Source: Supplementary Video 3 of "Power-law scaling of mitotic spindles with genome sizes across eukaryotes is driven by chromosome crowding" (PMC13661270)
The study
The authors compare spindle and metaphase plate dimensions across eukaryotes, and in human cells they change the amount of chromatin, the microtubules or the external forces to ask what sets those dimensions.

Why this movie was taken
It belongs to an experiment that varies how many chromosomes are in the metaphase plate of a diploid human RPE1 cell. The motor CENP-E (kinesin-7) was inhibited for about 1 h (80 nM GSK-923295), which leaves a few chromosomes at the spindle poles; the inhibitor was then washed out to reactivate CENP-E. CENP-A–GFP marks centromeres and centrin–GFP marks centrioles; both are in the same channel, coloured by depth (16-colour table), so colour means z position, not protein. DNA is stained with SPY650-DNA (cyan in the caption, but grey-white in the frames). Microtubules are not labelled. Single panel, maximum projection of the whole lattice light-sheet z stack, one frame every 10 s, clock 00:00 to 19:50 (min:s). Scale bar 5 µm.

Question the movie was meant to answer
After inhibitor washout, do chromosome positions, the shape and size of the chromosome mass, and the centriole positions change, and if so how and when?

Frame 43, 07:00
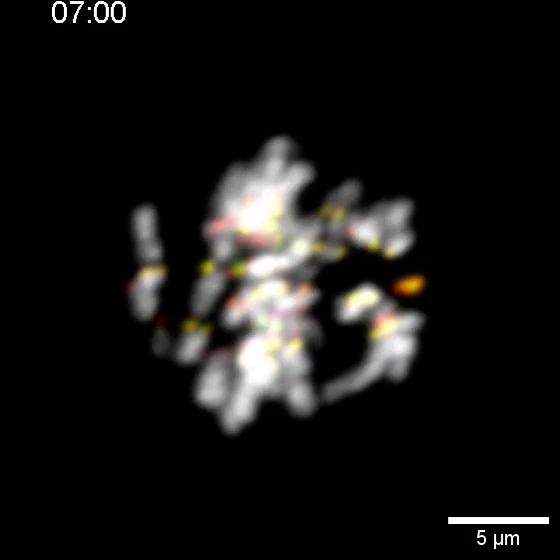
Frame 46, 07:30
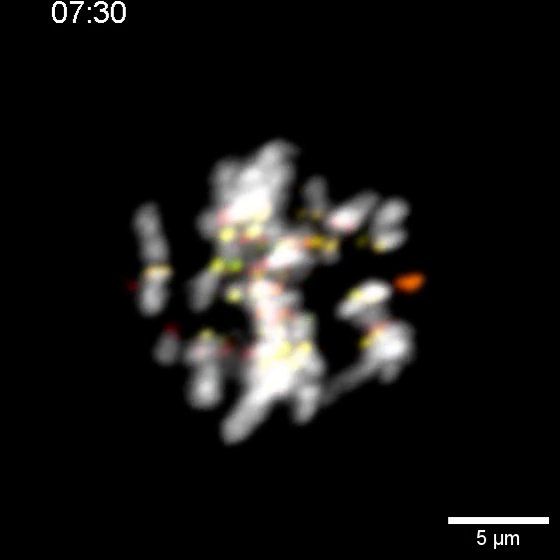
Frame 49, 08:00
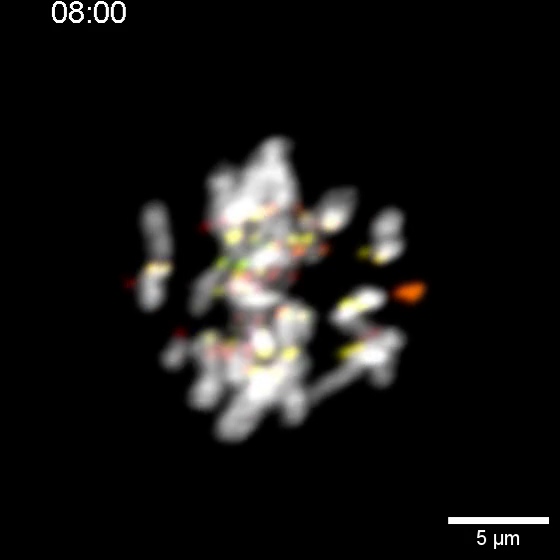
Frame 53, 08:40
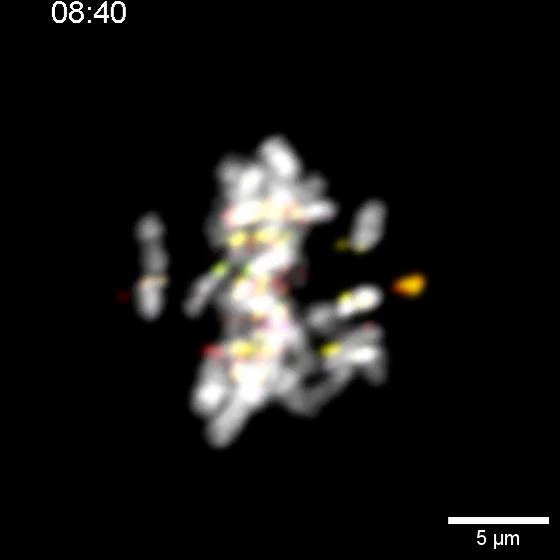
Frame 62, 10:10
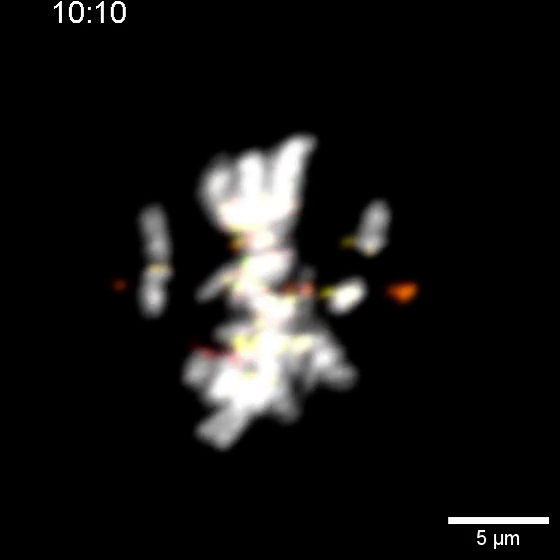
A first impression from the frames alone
A polar chromosome waits about 3 min with a stretched, axially oriented CENP-A pair before it congresses. Seen: from about 07:20 to 10:40 one CENP-A spot sits ahead of the chromatin on the equatorial side and its partner sits on the chromatin. By eye they are about 0.9-1.25 µm apart, and the pair briefly closes near 09:00. The chromosome stays roughly 3-3.5 µm from the centriole and starts its run only after about 10:20. The first chromosome to leave the smaller group also paused with an open pair about 3 µm from its own pole. Known: biorientation is thought to trigger fast congression. Inference: these pairs may already be pulled from both sides yet held in place, so a second step may set departure, such as k-fibre strengthening, loss of a brake or release of arms. Alternatives: only the leading sister is pulled, or the spots belong to overlapping chromosomes.

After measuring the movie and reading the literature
Stretched polar chromosome advances, retreats, then leaves
In one human cell, one of three measured chromosomes near the spindle poles held its two centromere spots about 1 micrometre apart for nearly three minutes, moved out and slipped back, and only then went to the middle for good.

A chromosome left beside a spindle pole must attach to microtubules and travel to the middle. The first reader saw one whose two CENP-A spots looked pulled apart for about three minutes before it moved, and suggested that a second step sets departure.

What would decide that cannot be tested here: there are no microtubule or checkpoint labels, no 3D data and one washout cell. The claim kept is narrow. One of three measured polar chromosomes shows the pattern.

Its two spots are real and resolvable. With one fit used for all three chromosomes and checked on synthetic pairs, spacing averages 0.96 µm from 07:30 to 10:10, at or above 0.85 in 14 of 17 frames, closing to 0.67 at 09:00. The pair lies 7-22° from the spindle axis. "Waits" is only half right: the pair moved from about 2.6 to 4.0 µm from its centriole, slipped back to 3.2, then left. The hinge at 10:20 separates roughly 0.3-0.4 from 1.8 µm/min, but dropping the last two frames removes the support for a hinge.

Three results go against a strong reading. The last left-pole chromosome congressed with a mean spacing of 0.62 µm. The first leaver on that side averaged 0.75 µm and reached 0.85 in only 1 of 20 frames, so it does not repeat the finding. Spacing did not predict the next movement (r = 0.20). Tilt in depth could hide stretch in the left pair, so that contrast is not decisive either.

The likeliest reading is that these sisters were pulled from both sides in the slow phase of congression. An axial CENP-A peak near 1.0 µm in one control metaphase cell gives a similar scale, but it is clear only in later frames and weak early. A leading sister sliding sideways along a fibre remains a serious rival; an earlier HeLa study states that this imaging cannot tell the two apart.

The source paper uses the experiment to measure plate size and density; sister spacing and pauses are absent from the text and review file searched. Its figure images could not be opened. The nearest paper, PMC12540835, already reports slow then fast movement, growing stretch, biorientation by about 2.5 µm from the pole and checkpoint loss starting before fast movement.

What is left is pair-level timing and a retreat in one chromosome: a new case of a known kind, of modest interest. Measuring the delay from first full stretch to departure in many 3D tracks would settle it.

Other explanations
1. Near sister attached to the near pole, leading sister laterally attached and pulled plateward by reactivated CENP-E. About 0.3. For: the lead spot is drawn off the chromatin; retreat coincides with closure at 09:00; the imaging cannot exclude it. Against: near-universal biorientation reported at this pole distance, spacing near the soft metaphase scale.
2. Arm drag, entanglement or polar ejection opens or holds the centromere. About 0.1. For: arms trail behind. Against as a required step: congression after reactivation succeeded without Kid and Kif4a. Drag itself is untested.
3. Spots from overlapping chromosomes, or a display artefact. About 0.05. Against: isolated chromosome, same depth colour, shared motion; the same fit gives 0.62 µm on another chromosome.
4. Rotation into the image plane contributes to the apparent opening. Not excluded for the rise from about 0.7 to 0.96 µm; it cannot produce a projected length longer than the true 3D distance, so about 1.0-1.2 µm is a minimum. It could also hide stretch in the left chromosome if that pair was tilted in depth, so that contrast is not proof of an unstretched pair.

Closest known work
NEAREST: PMC12540835, Nat Commun 2025 (opened). RPE1 CENP-A-GFP/centrin1-GFP lattice light-sheet imaging after CENP-E inhibitor (80 nM GSK-923295) and washout. Same: slow then fast congression; inter-kinetochore distance grows and the pair turns to the spindle axis; nearly all pairs bioriented by about 2.5 µm from the pole; Mad2 drops on average before fast movement and also, more slowly, on kinetochores that do not move. Different: population averages; I found no single pair with about 3 min of full stretch and a retreat in the passages read; its supplementary traces were not seen.
PMC4282051, J Cell Sci 2015 (opened). Live HeLa CENP-A/centrin pairs followed for 5 min: 80% of oriented unaligned pairs congress after CENP-E depletion, over 50% in inhibitor, and oriented pairs stall when CENP-Q is depleted. Same: an oriented pair can fail to leave. Different: cells, drug state, no stretch-to-departure time.
PMC12540731, Nat Commun 2025 (opened by keyword). Centrioles limit congression initiation when CENP-E is inactive; later movement and stretch are unchanged.
PMC5372006 and PMC7475649 (reviews; abstracts only, not opened).
LEFT AS NEW: only the pair-level timing and retreat of one chromosome.

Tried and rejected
First-version claim that the left pair sat at the fit's floor: rejected by synthetic pairs. First-version nocodazole range (0 to 0.02) was wrong; it is -0.08 to 0.02. Early automatic tracks of the left chromosome and left centriole jumped and were redone with tight seeds for the last left chromosome; the first leaver's pole distance remains unreliable and is not used. Nearest-neighbour spacing in Video 4 did not separate control from nocodazole, the axial fraction being even slightly higher in nocodazole (0.41 against 0.32). No stretch-movement correlation. On-axis right pair not measurable.

